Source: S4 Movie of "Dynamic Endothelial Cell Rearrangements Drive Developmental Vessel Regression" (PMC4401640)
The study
The authors use fixed mouse retinas, live zebrafish embryos and computer models of blood flow to study how endothelial cells, which line vessels, behave while young vessel networks are remodelled.

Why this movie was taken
To follow single endothelial cells in a living embryo during remodelling of the intersegmental vessels (ISVs). ISVs first form as sprouts from the aorta; a later set of sprouts arises from the posterior cardinal vein. The embryo is Tg(kdrl:mCherry-CAAX) (red, endothelial membranes), injected with pTol2:fli1ep:eGFP-CAAX, which gives mosaic membrane eGFP (green) in some endothelial cells. Red looks uneven between cells, so a dark area in one channel need not lack vessel. Time-lapse confocal imaging at 48 h post-fertilization; no drug treatment is mentioned. Panels, judged from the frames: left, green channel in inverted grey; middle, merge; right, red channel in inverted grey. The clock runs 00:00 to 09:20, read as h:min, about 10 min per frame. The scale bar is unlabelled (20 µm in the related figure).

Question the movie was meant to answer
How do individual endothelial cells in an ISV, and their connections to other vessels, behave over time, and what becomes of the cells?

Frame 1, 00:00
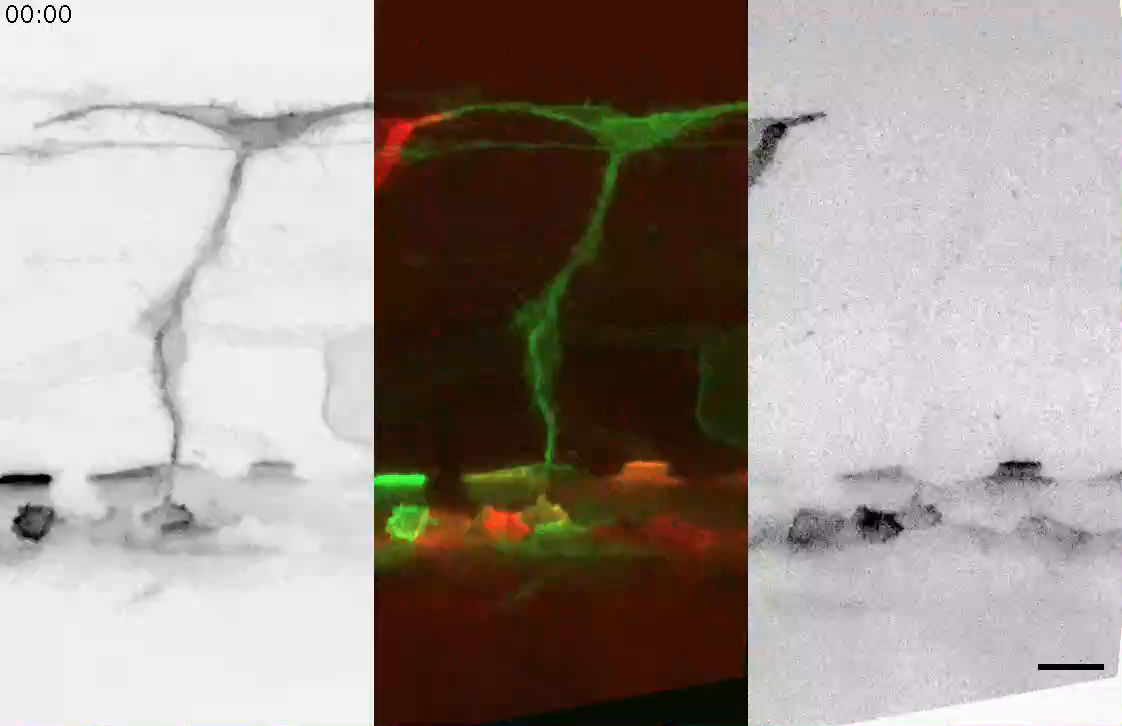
An intersegmental vessel (ISV) climbs between two muscle segments, linking the large axial vessels below to the dorsal longitudinal vessel (DLAV) above. Its wall is built from only a few endothelial cells, joined by junctions and able to move along one another. From other zebrafish work, primary ISVs sprout from the aorta, then sprouts from the posterior cardinal vein contact some of them. An ISV that gains a venous connection can lose its aortic one and become a vein, while the others stay arterial. Flow is thought to bias which connections survive, and cells leaving a regressing segment could migrate into neighbouring vessels or die. Following single cells here can separate those fates.

At the start, mosaic membrane eGFP marks a continuous ISV, its dorsal end spreading into a T along the DLAV with fine filopodia, so these cells are still exploring their surroundings. The vessel swells midway, probably around a cell body, and tapers to a slender stalk that reaches the level of the aortic roof. That stalk looks too narrow for an obvious open lumen, though flow cannot be judged. mCherry is barely detectable in this ISV, but it marks cells in the axial vessels and a neighbouring dorsal vessel. No venous sprout is clearly joined yet.

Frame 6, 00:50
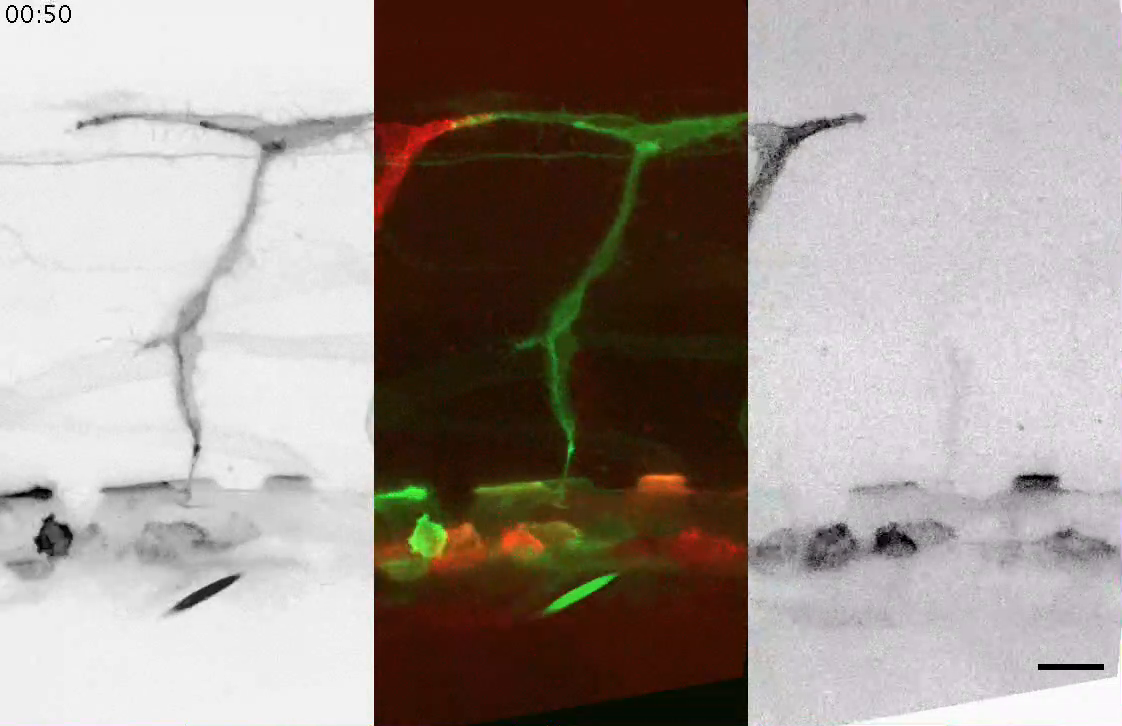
The ISV's link to the aorta is narrowing but has not visibly broken. Above the aortic roof, the stalk has thinned to a thread over roughly the last 20 minutes. A dense eGFP-marked knot now sits at its upper end, and fine, hooked processes remain at the roof. Membrane gathering at the knot would fit a cell withdrawing its rear while still held by a small junction, though cell edges and junctions are not resolved.

A faint mCherry-positive strand has become visible alongside the lower ISV, from the axial vessels to about the midway swelling. It is probably a second endothelial cell, perhaps from a venous sprout, but its origin is unclear and it could be a dim cell already in the wall.

The swelling repeatedly puts out short side protrusions, so its cell remains motile. Along the DLAV, the neighbouring mCherry-rich cell reaches slightly further over the eGFP arm, whose tip draws back a little, consistent with cells shifting along one another.

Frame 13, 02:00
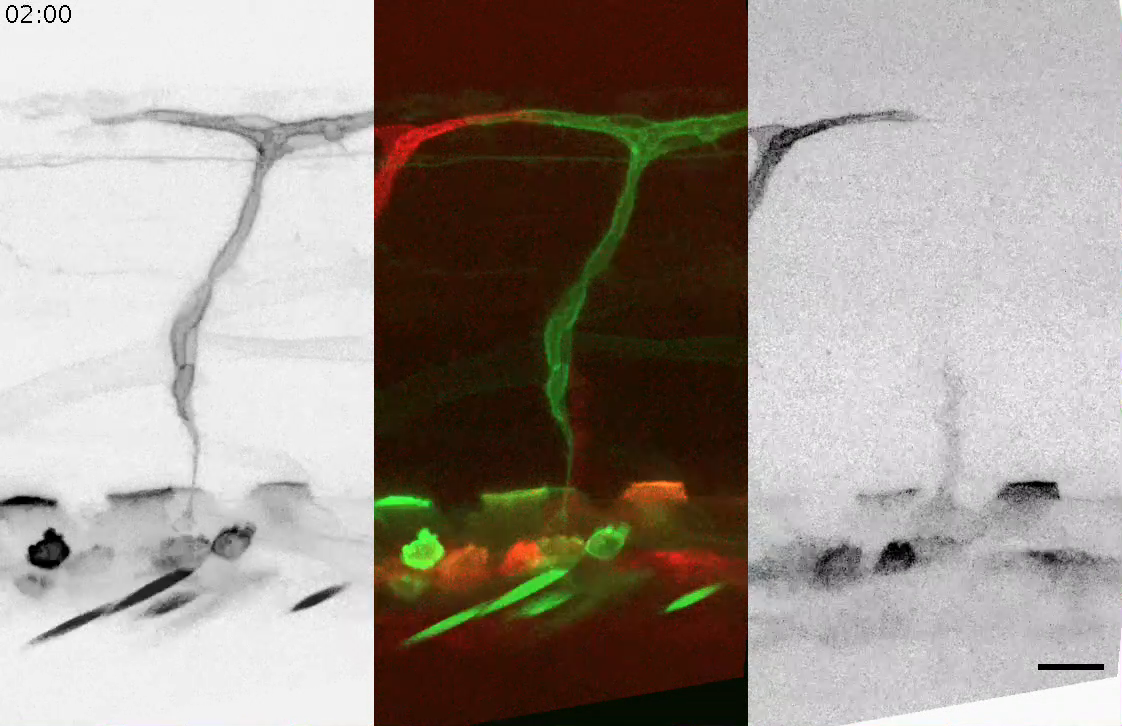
The eGFP-marked ISV is probably opening a lumen by linking separate pockets, while its aortic stalk stays too thin to show one. A pale pocket lies in the midway swelling by about 01:20-01:30, and another opens at the DLAV junction by about 01:40, with a slender shaft still between them. By 02:00 that shaft has widened too, and paired membrane edges enclose a paler core from the DLAV to the swelling. The space therefore need not spread only from above downward; pockets joining along the vessel fit as well. A fine line crosses the swelling, perhaps a cell border or a membrane separating pockets. The swelling's side protrusions have gone, so its cell is probably taking on a tubular shape. Fluid pressure could help inflate it, but flow is not visible.

The thread still reaches the aortic roof. The dense knot faded by about 01:20 without detachment, which weakens its reading as a withdrawing rear.

The mCherry strand is now more distinct, with small side projections and a base that merges with the axial vessels. This favours a separate, motile endothelial sprout beside the stalk; a venous origin is plausible but unproven. Along the DLAV, the mCherry-rich cell continues to advance over the eGFP arm.

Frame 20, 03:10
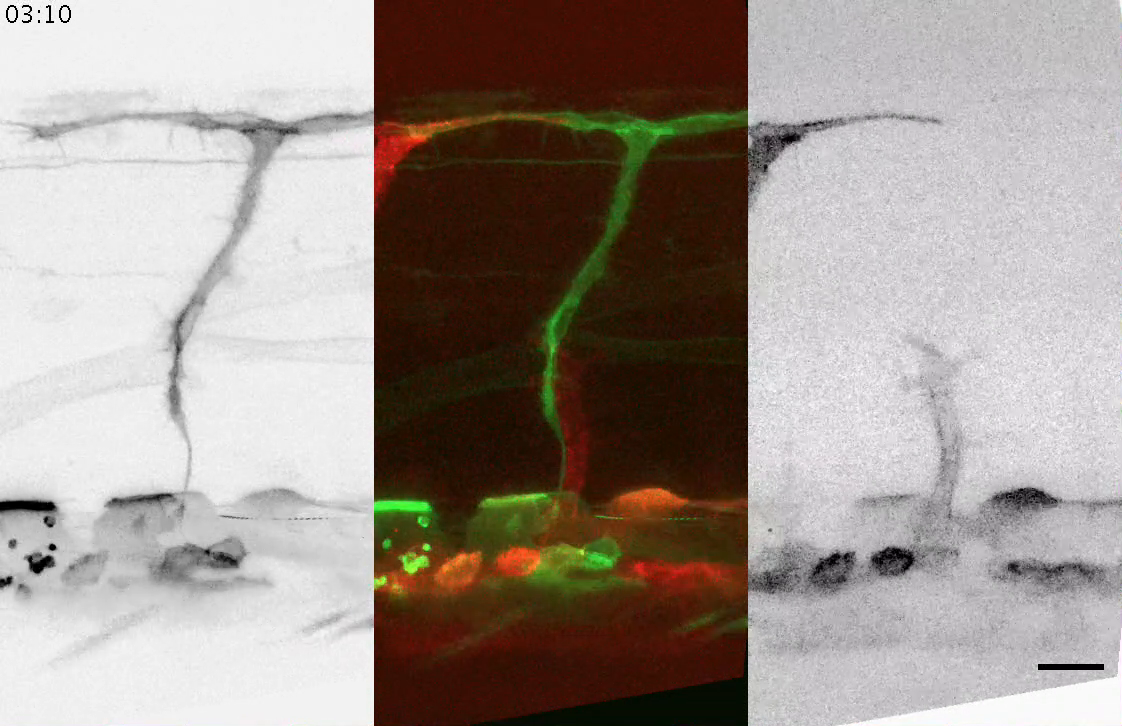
A second endothelial sprout is growing up from the axial vessels and is now probably in contact with the eGFP-marked ISV. The mCherry strand widens, shows hints of paired edges by 03:10, and spreads into a branched, filopodia-like tip at the level of the former midway swelling. This looks like a leading front, and strengthens the case for a separate, probably venous, sprout over a dim wall cell. A junction or shared lumen is not resolved.

The lumen inferred earlier did not persist here: by 02:40 the swelling has narrowed into a dense cord, suggesting that its space collapsed or its cell reshaped against the newcomer. Fine side protrusions return along the ISV and DLAV, so these cells are motile again. The aortic thread survives, slightly bowed.

Along the DLAV, the eGFP arm has re-extended while the mCherry cell also advances, lengthening their overlap. In the axial region, a rounded eGFP-marked cell breaks into small bodies by 02:40, possibly by dying; its identity is unknown.

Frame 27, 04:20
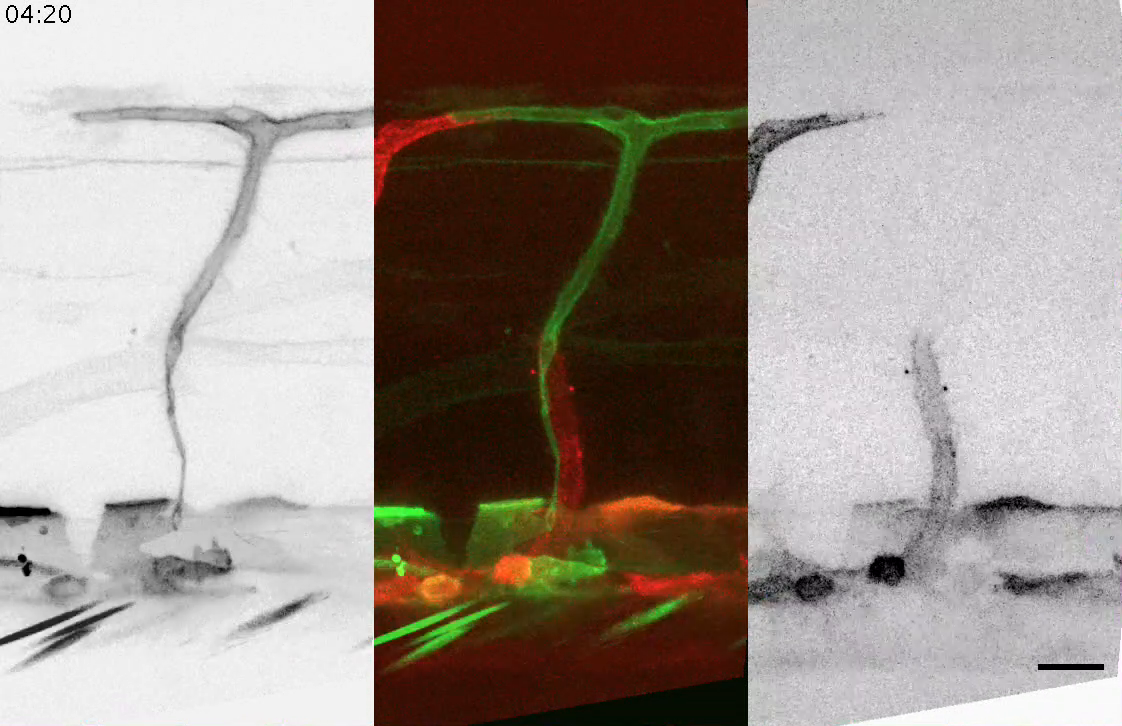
The ISV is probably being re-plumbed onto the second sprout, while its aortic link remains as a remnant. The mCherry-marked sprout keeps a forked, exploring tip until about 03:40-03:50 and still puts out side projections at 04:00-04:10; only by 04:20 is it a smooth, parallel-edged tube, ending where the eGFP-marked ISV narrows. A front that explores the contact for about an hour and then quietens fits a junction being established slowly and a joining lumen, though neither is resolved. Its base runs past the aortic roof toward the deeper axial vessels, strengthening a venous origin.

Above that contact, paired membrane edges now run up the ISV and into the DLAV, and filopodia are largely gone, so the earlier collapse was local and the cells are becoming tubular. Below it, the dense cord thins, lengthening the slender aortic stalk; a small forked foot still holds the roof.

Streaks in the axial region are probably circulating cells, showing flow there but not in the ISV. Along the DLAV, the eGFP and mCherry tips both retract, shortening their overlap.

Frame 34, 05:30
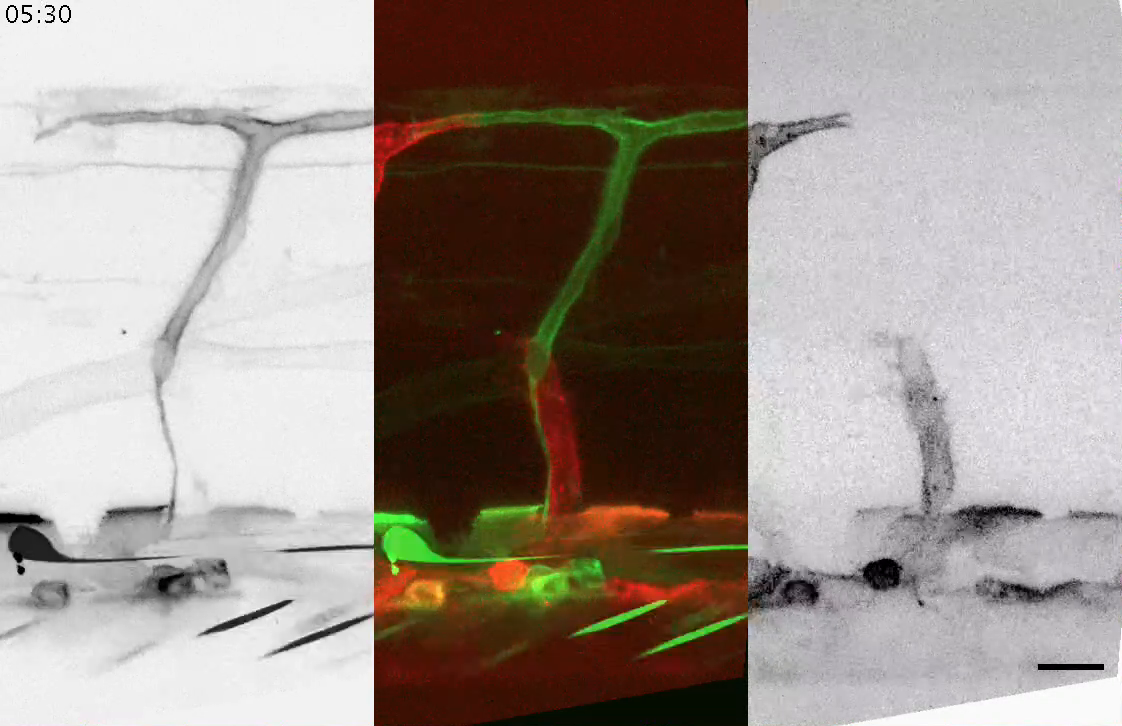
The eGFP-marked ISV is probably extending its lumen down to the venous-type sprout, which would bypass the aortic stalk. By 04:40 the narrow ISV end at the contact has opened into a pale, oval swelling with paired edges, and it persists to 05:30. The mCherry-marked tube overlaps this swelling, so cells of both origins probably share its wall. Pressurised fluid or membrane remodelling could widen it, but no circulating cells cross it; streaks remain confined to the axial vessels, so perfusion is unproven.

Just below, the ISV pinches abruptly and the formerly dense upper stalk thins into an even thread. This fits membrane being drawn upward from a segment without lumen, yet its foot still reaches the aortic roof. From about 05:00 a second, faint eGFP-marked process appears at the roof a short distance beside the intact thread, so it probably belongs to another, weakly labelled cell. By 05:20–05:30 the mCherry tip becomes irregular, with faint side projections, so the join I called stable is still being remodelled.

Along the DLAV, the mCherry tip withdraws early while the eGFP arm advances beneath it until about 05:00, then holds: the cells exchange territory while staying overlapped.

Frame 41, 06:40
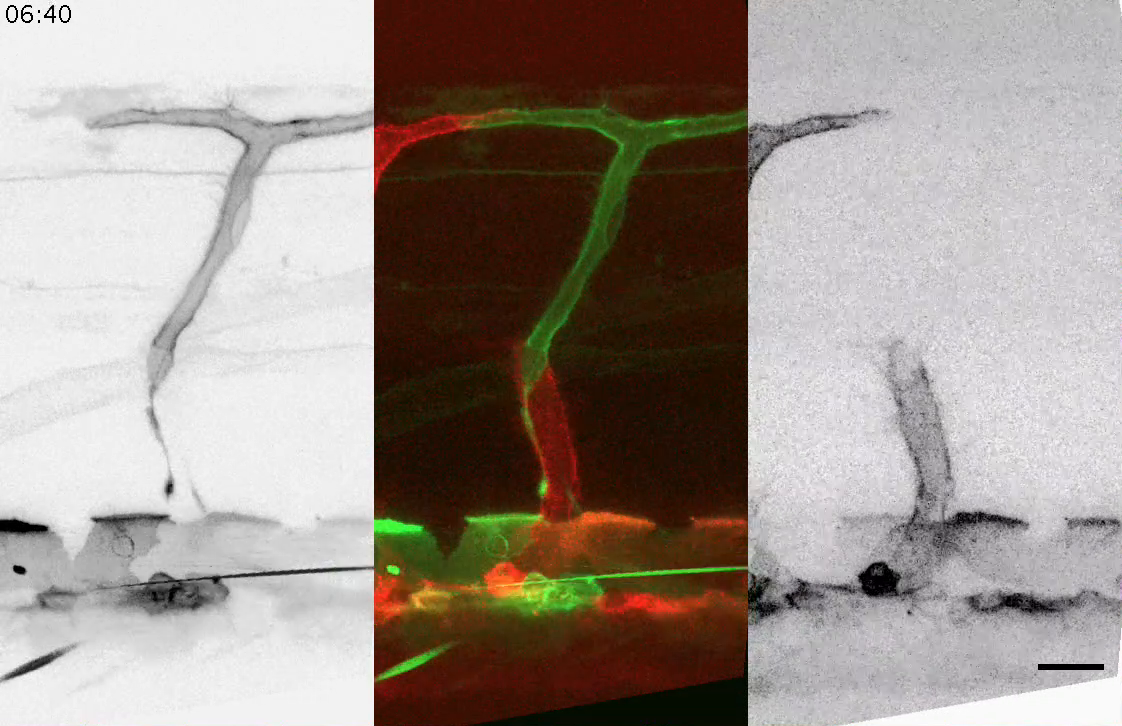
The ISV has let go of the aorta, completing its probable switch to the venous-type sprout. The eGFP-marked thread still reached the aortic roof at 06:00. By 06:20 its foot had condensed into a dense bulb at or just above the roof, and by 06:30–06:40 a clear gap had opened. The bulb then rises only slightly while the thread becomes beaded, so the end is probably being reeled in by slow withdrawal of the cell's rear, after its last junction dissolved, rather than snapping back under high tension. No fragments are visible, which favours retraction over death, although beading alone could also mean a fragile process.

The mCherry-marked tube stays wide, and its tip still overlaps the oval swelling of the ISV. This fits a continuous venous-type route, but no cells are seen crossing it.

Along the DLAV, the exchange of territory reverses: the eGFP arm withdraws while the mCherry tip advances.

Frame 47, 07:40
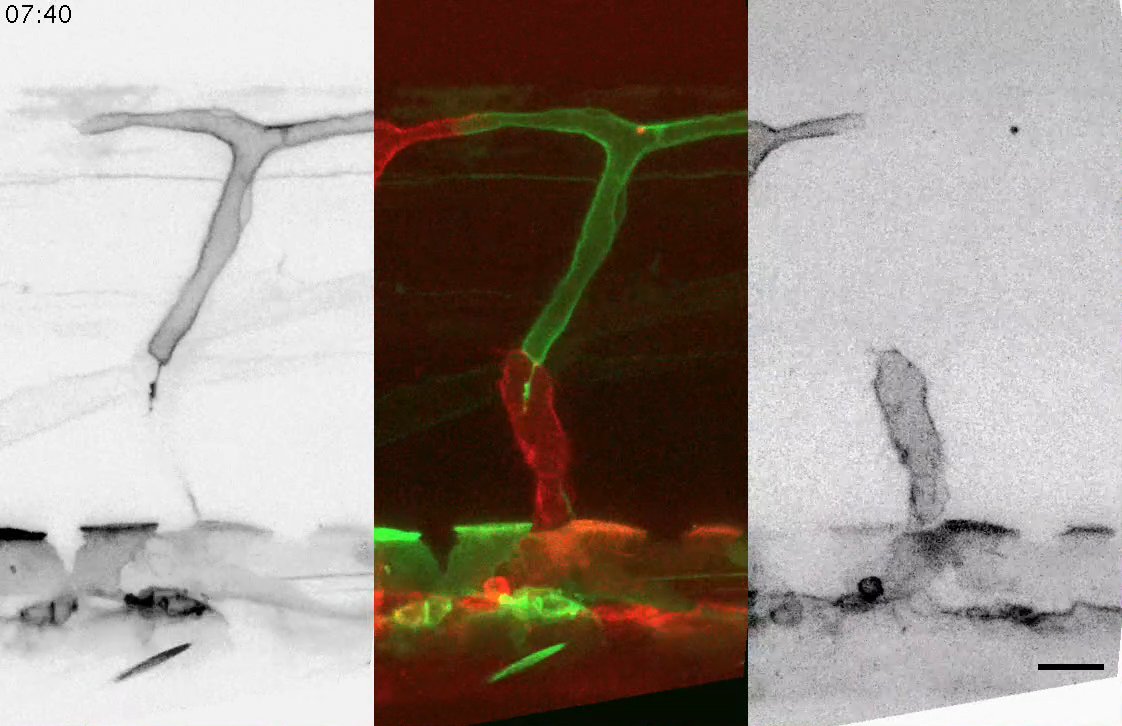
The eGFP-marked ISV cell is withdrawing its former aortic branch into the surviving vessel wall, so its rear is being recovered rather than lost. After rising only about 5 µm between 06:20 and 06:40, the dense membrane moves roughly 20 µm in the next 20 minutes (taking the bar as 20 µm): by 06:50 it is already well up the thread, trailing a thin tail, and by 07:00 it is a compact bulb near the ISV's end. So slow reeling gives way to a faster step, perhaps as a residual adhesion lets go and cortical tension is released. Faint specks mark the path at 07:00–07:20 and then fade, probably shed membrane, but the cell does not break up. A short, beaded tail then lingers over the mCherry-marked tube.

The pale lower swelling of the ISV gives way to a blunt tube end by 07:40, while the mCherry-marked upper tube broadens and loses most side projections. The cells are probably consolidating an end-to-end junction. Around 07:30 the tube's lower end looks rounded and closed just above the aortic roof, so it may hold a lumen pocket not yet open to the vein, and perfusion is unproven. The ISV itself widens slightly, fitting lumen expansion.

Along the DLAV, the mCherry tip retreats as the eGFP arm edges forward, so territory there is still being exchanged.

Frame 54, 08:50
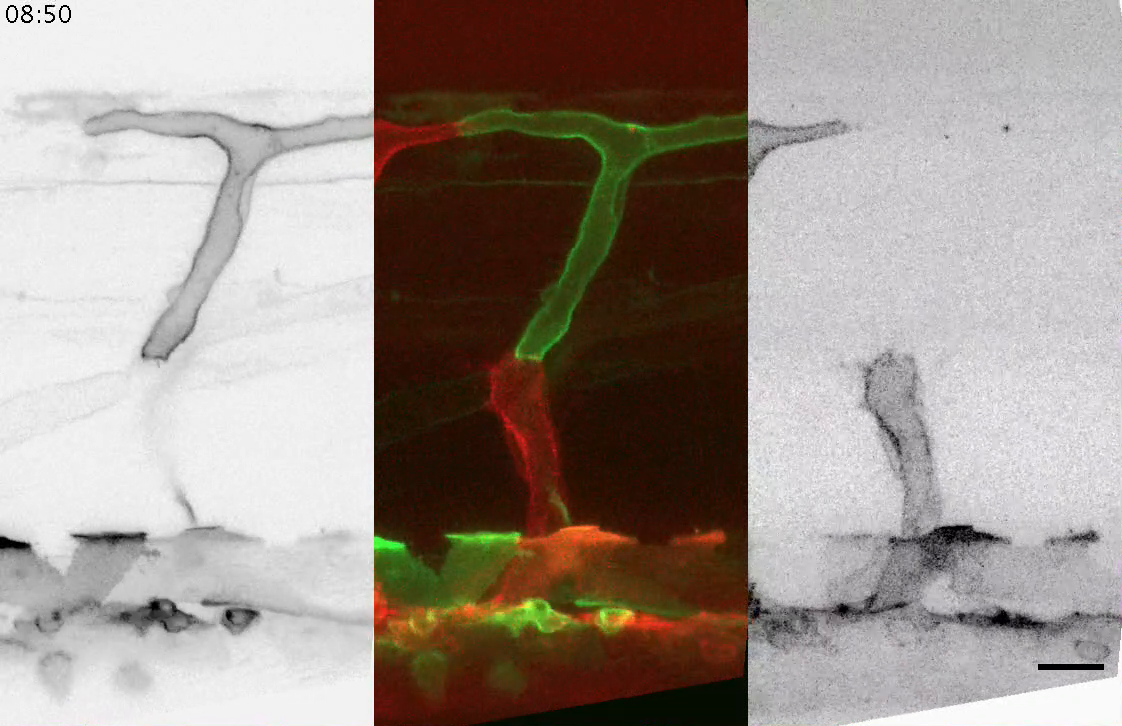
The eGFP-marked ISV cell has finished absorbing its former aortic branch, while the venous-type tube below probably changes from a closed pocket to an open channel. The beaded tail shortens quickly by 08:00, lingers as a small point through 08:30, then merges into a blunt, dense-edged end by 08:40–08:50. The cell survives within the remaining vessel, so this branch regressed by withdrawal and incorporation, with no sign of death. That dense edge abuts the mCherry-marked tube, fitting an end-to-end junction, and the ISV's lower end has broadened.

The mCherry-marked tube is rounded at both ends by 08:10–08:30, and its lower end lifts several micrometres off the aortic roof, leaving only a dim, narrow link to the base. At 08:40 that lower end disappears and an even tube runs down to the roof and on toward the deeper vein. This fits a blind lumen opening into the venous base, though two cells rearranging could look similar. The tube's upper end turns angular and spiky at the same time, so its cell is reshaping; perfusion remains unproven.

A diffuse eGFP trace along the tube strengthens markedly, and the short streak at the roof persists. Both are probably weak expression in other endothelial cells; the streak appeared before the branch detached, so it is not its residue.

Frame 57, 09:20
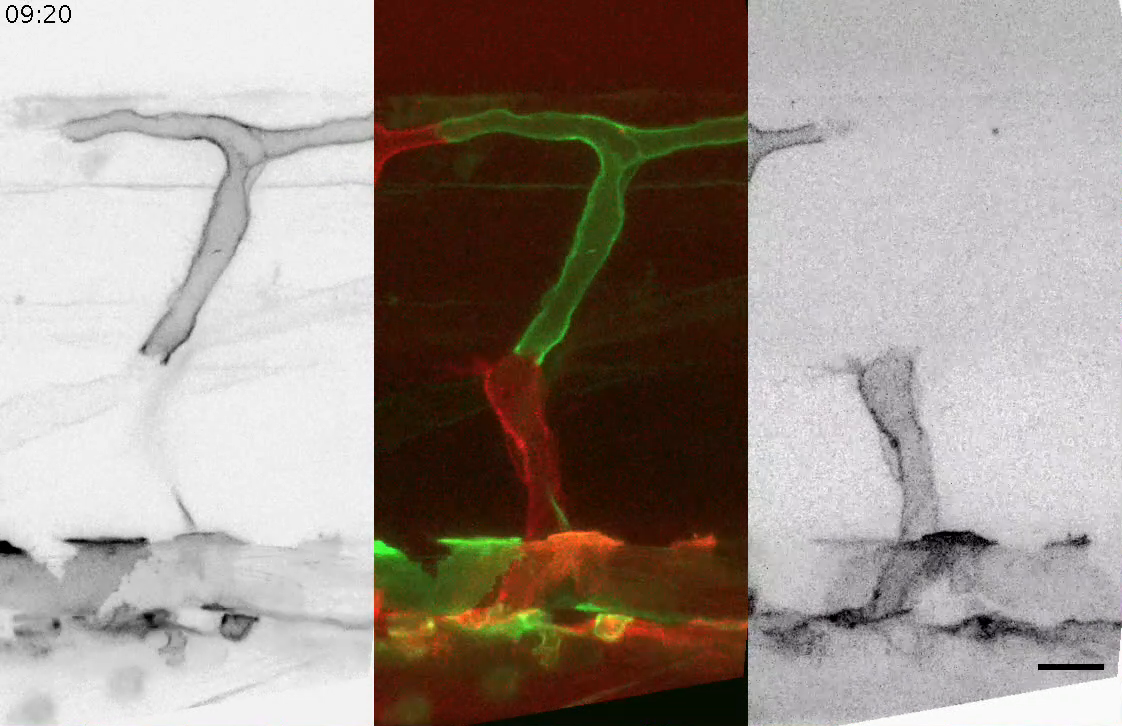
The eGFP-marked ISV cell is probably opening its lower end into the venous-type tube. The dense membrane that closed this end at 08:50 is partly lost by 09:00, and by 09:10–09:20 two dense side edges flank a paler mouth over the mCherry-marked tube. This fits rearrangement of the end wall into a ring-like junction around a shared lumen, though a tilted cell border could look similar. A short line inside the ISV at 09:20 could be a passing cell or a membrane fold, so perfusion stays unproven.

The mCherry-marked cell extends a longer side projection beside the join, so it is connected yet still motile. Along the DLAV, the eGFP arm advances steadily as the mCherry tip retreats, mostly by 09:00.

No aortic branch re-forms. Across the movie, the ISV apparently exchanged an aortic for a venous-type connection, and its eGFP-marked cell withdrew into the remaining vessel without visible death.

